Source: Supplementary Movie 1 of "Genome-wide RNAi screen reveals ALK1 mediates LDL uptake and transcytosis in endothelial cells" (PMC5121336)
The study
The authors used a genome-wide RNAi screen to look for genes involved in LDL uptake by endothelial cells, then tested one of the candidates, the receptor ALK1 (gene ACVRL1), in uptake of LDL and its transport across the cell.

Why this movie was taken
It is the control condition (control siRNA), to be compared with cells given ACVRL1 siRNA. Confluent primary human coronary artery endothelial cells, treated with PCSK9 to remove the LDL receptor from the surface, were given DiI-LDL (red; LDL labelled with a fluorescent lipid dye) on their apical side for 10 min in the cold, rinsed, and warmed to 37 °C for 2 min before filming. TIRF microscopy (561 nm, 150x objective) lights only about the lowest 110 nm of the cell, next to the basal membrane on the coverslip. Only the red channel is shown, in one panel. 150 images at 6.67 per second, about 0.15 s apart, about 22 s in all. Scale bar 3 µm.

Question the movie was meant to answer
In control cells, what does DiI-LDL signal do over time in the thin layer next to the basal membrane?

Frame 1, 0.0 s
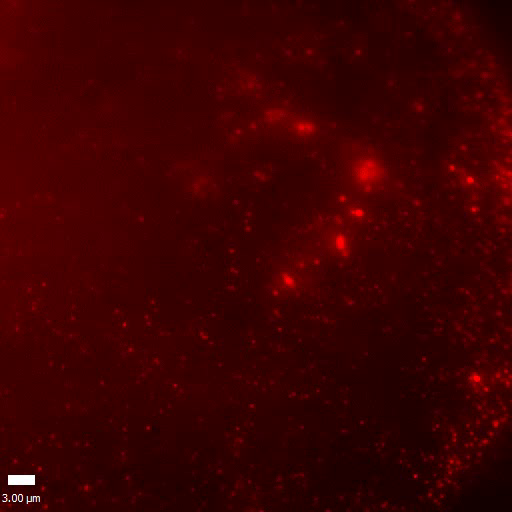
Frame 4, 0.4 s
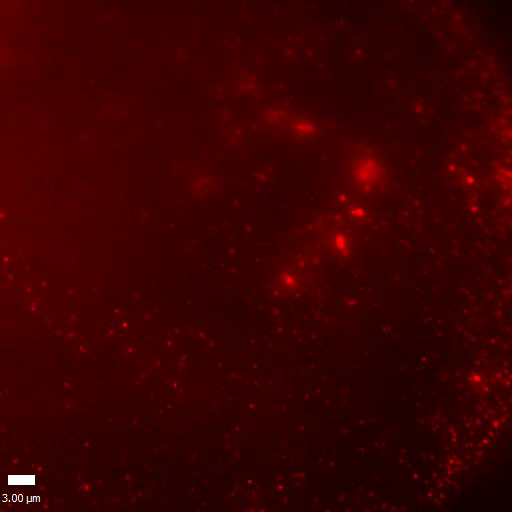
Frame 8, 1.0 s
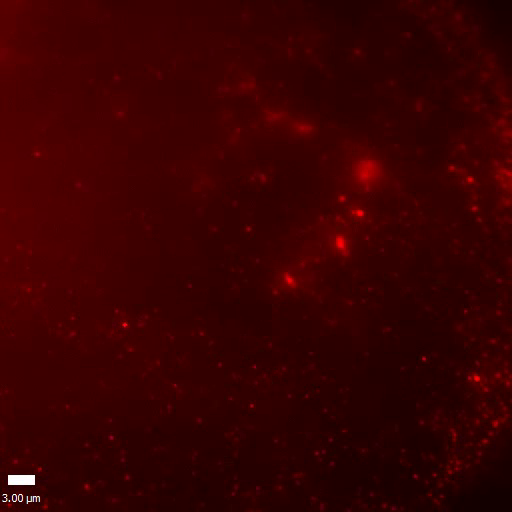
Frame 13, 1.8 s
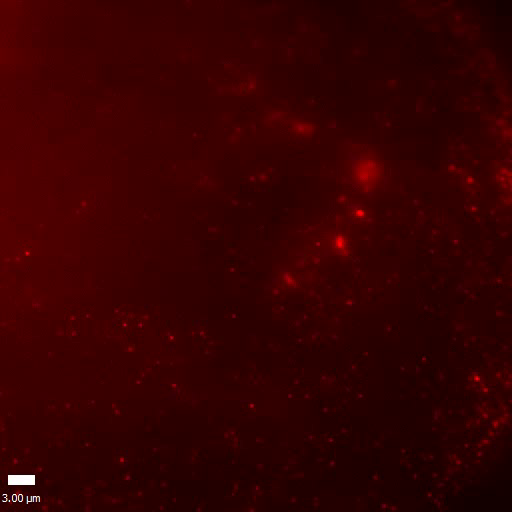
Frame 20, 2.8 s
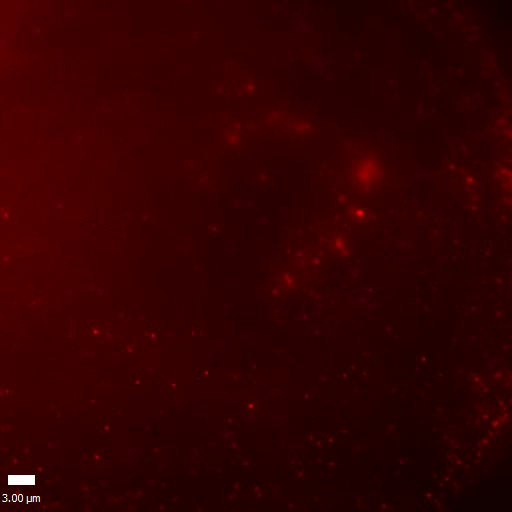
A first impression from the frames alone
The steepest loss of puncta begins when filming begins, not when the cells are warmed. Seen: detectable puncta fall to about half by 1.8 s and keep falling, with the steepest loss in the first frames. Background: the cells had already been at 37 °C for about 2 min. Inference: if fusion alone emptied the layer this fast, the pool should have been largely spent, or balanced by arrivals, before frame 1. The new event at frame 1 is probably laser exposure, so bleaching, light-driven dye loss or light-disturbed traffic may set much of the early decline. The earlier notes report nearly the same fractional decline after ACVRL1 siRNA, which fits a cause common to both conditions. This limits the use of the decline as a measure of exocytosis.

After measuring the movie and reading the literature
Spots under the cell both fade and vanish
In two cells, one movie each with and without ALK1, more than half of the glowing LDL spots beside the coverslip are lost within two seconds of filming: about 60% of the lost light goes in sudden disappearances and about 40% in gradual fading that is probably bleaching, so the overall decline cannot be read as LDL leaving the cell.

The untested part comes first: neither movie varies laser dose and there are no fixed cells, so light as the cause of the decline is inferred. A further test also overturned my first view that bleaching is the main cause.

The reader's observation holds in both movies, one cell each. Comparing equally encoded keyframes, control puncta fall from 422 to 203 in 1.8 s and to 114 by 3.6 s; the ACVRL1-siRNA cell falls from 271 to 108 to 61. The especially steep first frame is partly video compression. Maximum slope at frame 1 is in any case expected of any exponential decay.

Two losses overlap. Following each starting punctum at a fixed position, 165 of 370 in control vanished abruptly by 1.8 s, 101 faded below threshold and 104 remained; in the ACVRL1 cell, 102, 68 and 61 of 231. Abrupt events account for 57-63% of the brightness lost, and the rest is not abrupt, at three thresholds in both movies. The vanishing puncta rarely reappear within 7 px, close to chance, although the same test recovers almost all injected hops it sees. They may have fused, moved up, moved fast, or been destroyed; the movie cannot say.

The gradual part looks like photobleaching. Among bright puncta without a step, 53 of 60 in control and 34 of 37 in ACVRL1 had lost over a tenth of their brightness by 1.8 s, and more diffuse clusters faded less than sharp ones. New arrivals remain bright throughout. Several measurements weaken this. Residents still above threshold are as bright as newcomers. In control the blur effect is weak (rho -0.14, p=0.10 at frame 13). Fading does not track local background, and control arrivals fall from 13 to 2.7 per s without dimming, so supply also declines.

The timing argument survives only as an order of magnitude: initial loss exceeds detected arrivals about tenfold, but arrivals are undercounted in crowded regions.

For the paper the consequence is limited. It counts sudden drops in stationary vesicles beyond each vesicle's own fading, 20-40 per control movie, and plots relative events (Fig 7a), not the pool decline. My 229 abrupt losses in control, under looser criteria, should not be called exocytosis. The text, Fig 7 and supplement read do not discuss the decline. Illumination-induced fading is known (PMC11543600). What remains is a caution: roughly 40% of the early signal loss in these two movies is fading rather than sudden disappearance.

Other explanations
1. Fusion or departure dominates: about 50% as largest contributor to the count loss. For: 165 of 370 control and 102 of 231 ACVRL1 puncta vanish abruptly by 1.8 s. Short hops do not explain it: reappearance within 7 px at >20 is 4 of 82 (chance 0.04) and 6 of 57 (0.07), at >8 26 of 229 (0.11) and 12 of 157 (0.08), near chance; the same test found 48 of 49 and 48 of 48 detected injected hops. Fusion and upward departure are not separated. Against fusion alone: 229 abrupt losses versus the paper's 20-40 exocytosis events per control movie, and the near-universal dimming.
2. Photobleaching as largest contributor: about 30% (see best explanation).
3. Light-driven dye release or vesicle loss: about 10%. For: abrupt hazard falls from 0.31 to 0.20, 0.15, 0.07 per 0.9 s (ACVRL1 0.28, 0.22, 0.18, 0.11). Against: dimmed puncta can no longer register a step, which alone lowers the late hazard.
4. Fast motion beyond the search radius: about 8%. At 12-20 px the test is swamped by chance (up to 0.51), so it is not excluded.
5. Focus or angle shift: about 2%; no lateral drift, sharp newcomers.
6. Codec: part of the frame 1-to-2 plunge. Abrupt losses do not cluster at keyframes (24 versus 29.1 expected; ACVRL1 15 versus 20.0).

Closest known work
Nearest opened for the gradual part: PMC11543600 (passages), which shows that continuous illumination photobleaches dyes within the first ten frames and can bias quantitative readouts. Same: light-linked fading as a confounder. Differs: immobilised dyes, confocal/STED, no DiI or LDL.
Nearest for the assay: PMC12510203 (passages) and PMC11004410 (passages): HCAEC DiI-LDL TIRF, 150 frames, events as rapid drops; no bleaching control found in the passages. PMC7939458 and PMC11358031, passages: same 2 min warm-up and TIRF. PMC5670330, passages: same objective, depth and frame rate with HDL. PMC1876815 and PMC2597054: searched for 'bleach' only, no resident-pool analysis found. The original assay paper (ref 18) was not found openly.
Left as new: only the measured 60/40 split for these two movies, no new principle.

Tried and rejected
- WITHDRAWN: my first version named bleaching the largest contributor at about 80%; the abrupt/gradual split went against it.
- WITHDRAWN: 'brightness just before a step falls with time' as evidence for bleaching; a step seen later necessarily follows more dimming.
- WITHDRAWN: two hand-picked blurred blobs, replaced by all clusters.
- Tile fading rate versus local background: no correlation.
- Newcomers as an exposure clock: mean life 0.41 s control, 0.39 s ACVRL1, too short.
- Two-exponential fast component: dropped, confounded by the keyframe effect.
- Reappearance test beyond 12 px: chance too high to use.
- 152 versus 70 newcomers between movies: one cell each, not claimed.

